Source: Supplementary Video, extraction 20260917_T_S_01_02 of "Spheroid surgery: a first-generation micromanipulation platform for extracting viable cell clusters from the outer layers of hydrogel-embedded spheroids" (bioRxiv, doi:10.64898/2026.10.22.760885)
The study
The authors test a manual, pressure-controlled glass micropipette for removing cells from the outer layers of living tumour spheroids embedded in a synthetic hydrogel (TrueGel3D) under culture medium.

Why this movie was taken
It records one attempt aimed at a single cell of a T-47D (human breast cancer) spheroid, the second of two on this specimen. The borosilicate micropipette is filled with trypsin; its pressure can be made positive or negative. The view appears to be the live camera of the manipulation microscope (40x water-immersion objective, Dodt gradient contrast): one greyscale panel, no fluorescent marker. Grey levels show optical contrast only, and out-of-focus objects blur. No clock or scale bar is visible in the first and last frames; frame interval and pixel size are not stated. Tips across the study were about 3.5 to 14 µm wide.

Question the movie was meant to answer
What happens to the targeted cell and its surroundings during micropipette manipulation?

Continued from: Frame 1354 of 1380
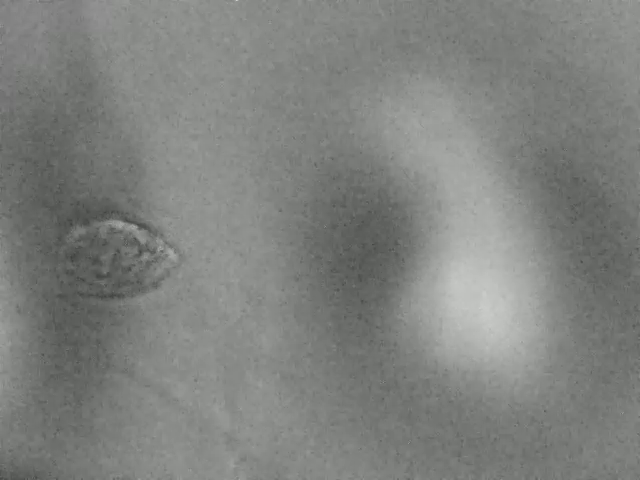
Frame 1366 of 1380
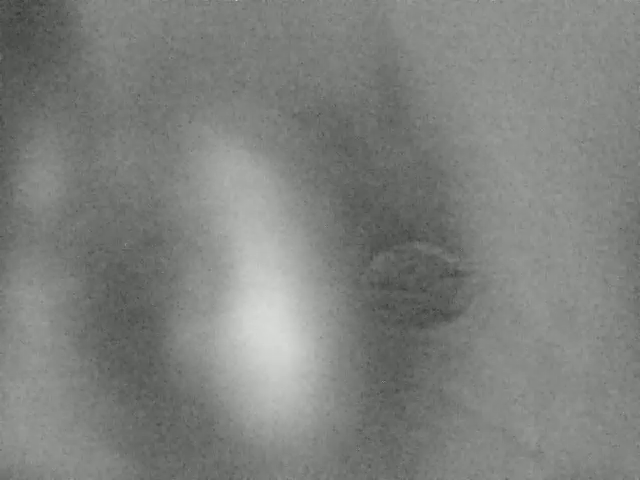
The compact cell between the masses rests in place while the view sweeps across it. Its apparent jump by frame 1356 is shared by the shadow above it, the faint line beyond its tapered end and the bright patch on its blunt side, which enters view as a second blurred mass. From 1360 to 1366 the cell and this mass again shift together.

The second mass is a different body from the one the cell moved clear of in the last interval, so the cell lies between the two. Staying put fits a cell settled in still medium or lodged in gel, and contrasts with the hops before 1330: whatever moved it then, flow, sliding gel or a hidden pull, is not acting now. Its neighbour's closeness is only overlap in projection and shows no contact.

At 1360 and 1362 its rim is largely continuous around dense granules, without obvious blebs or spillage, arguing against gross lysis. It looks slightly fuller than at 1354, but focus could explain that as well as cortical relaxation. Its streaked look at 1366 is motion blur.

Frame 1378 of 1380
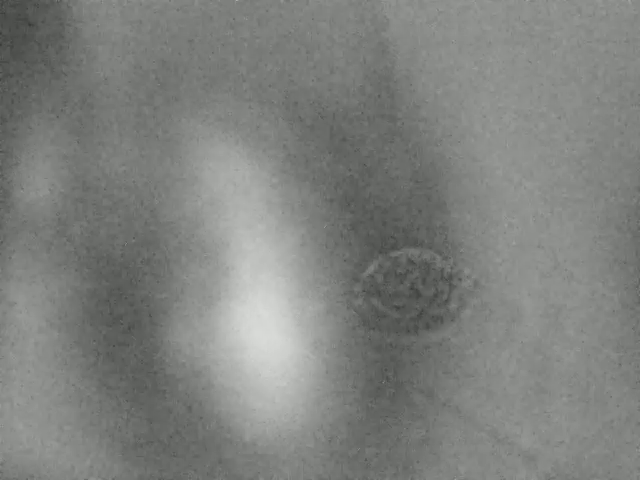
The cell in view ends the recording at rest and apparently whole, with no active movement. The streaks at frame 1366 resolve into coarse granules by 1368, confirming motion blur, and the cell then holds its place beside the blurred mass through 1378. Such stillness fits settling in quiet medium or lodging in gel, but does not show reattachment.

Its rim is largely continuous around dense cytoplasm, without clear blebs, spillage or swelling, so gross lysis is unlikely. The cell stays oval with a weak taper, so if it was stretched, any cortical recoil is incomplete. Small specks at the tapered end could be membrane folds or stuck debris. A faint line running away below the cell could be a gel crease, matrix strand or blurred glass edge; nothing shows it pulling.

The target's junctions failed before its membrane did at release, whichever cell this is. Whether the released cell is the one resting here stays open, because it was lost after 1261 looking larger and fainter. Trypsin's share and viability remain untested.

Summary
In other work, T-47D spheroids are compact, with strong E-cadherin at cell membranes (PMC13116449), while a contractile actin cortex rounds single cells up. Removing one whole requires the junctions to fail before the membrane does. Until about frame 76 the pipette met no cell. By 163 a dome-shaped cell stood out from the spheroid, and the tip reached it at 250. Twice its apex was drawn to the mouth (268–271, 553–556) and sprang back, and it held through repeated work at its base until 634. It then came free between 637 and 643, sat on the mouth against the spheroid, and was pulled clear by 658 with no neighbour attached. It became nearly spherical and was towed twice by about two diameters (817–832, 888–931), held by suction or sticking. It dropped off the glass at 979–982, trailed the tip and elongated. After that it was moved to and fro without visible contact, fading and looking larger, and was lost after 1261. A smaller, granular cell, not certainly the same one, rests beside a blurred mass at 1378. Frame interval is unknown, so durations cannot be given.

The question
The movie answers this partly. It shows clearly that the target cell was detached singly (637–658), carried on the tip and then left outside it (from 982). It kept a continuous rim and granular cytoplasm without obvious blebs or spillage at 873, 917 and 1042. After about 1090 its rim is incomplete and its integrity cannot be judged. The spheroid showed no gross tearing; a small peak from 658 to 748 may mark the attachment site, but the spheroid left view soon after 757. In the first attempt on this specimen, a much wider pipette instead drew out a broad tongue of attached tissue. The movie does not show whether trypsin, suction or shear broke the junctions, or whether the cell survived. The identity of the cell at 1378 is unproven: tracking breaks at 1264–1276, and the cell seen afterwards is more compact.

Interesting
1. The target bulged from an otherwise smooth spheroid before contact (163). It could be weakly adherent, mitotic, dying or loosened by the first attempt, so its release may not represent flatter neighbours. The bulge is certain, its cause is not. Label E-cadherin, DNA and caspase activity beforehand, and compare domed with flat cells.

2. The freed cell was nearly round at 772, elongated around release, and remained long at 1042 without glass touching it; by 1165 its outline looked about a third longer still and fainter. Slow cortical relaxation, flattening or swelling are possible, with low confidence; rotation, a hidden load or defocus could mimic them. Image F-actin and a membrane-integrity dye in three dimensions with known timing, with and without myosin inhibition.

3. The cell followed the withdrawing tip across a gap (982–1033), beside a faint wisp, and later swung to and fro, once together with a nearby speck (1165–1171). The wisp suggests a membrane, matrix or DNA tether; the shared motion with the speck favours moving fluid or gel. Confidence is low for both. Use membrane and DNA dyes, DNase, and tracer beads to map flow, with a pressure record.

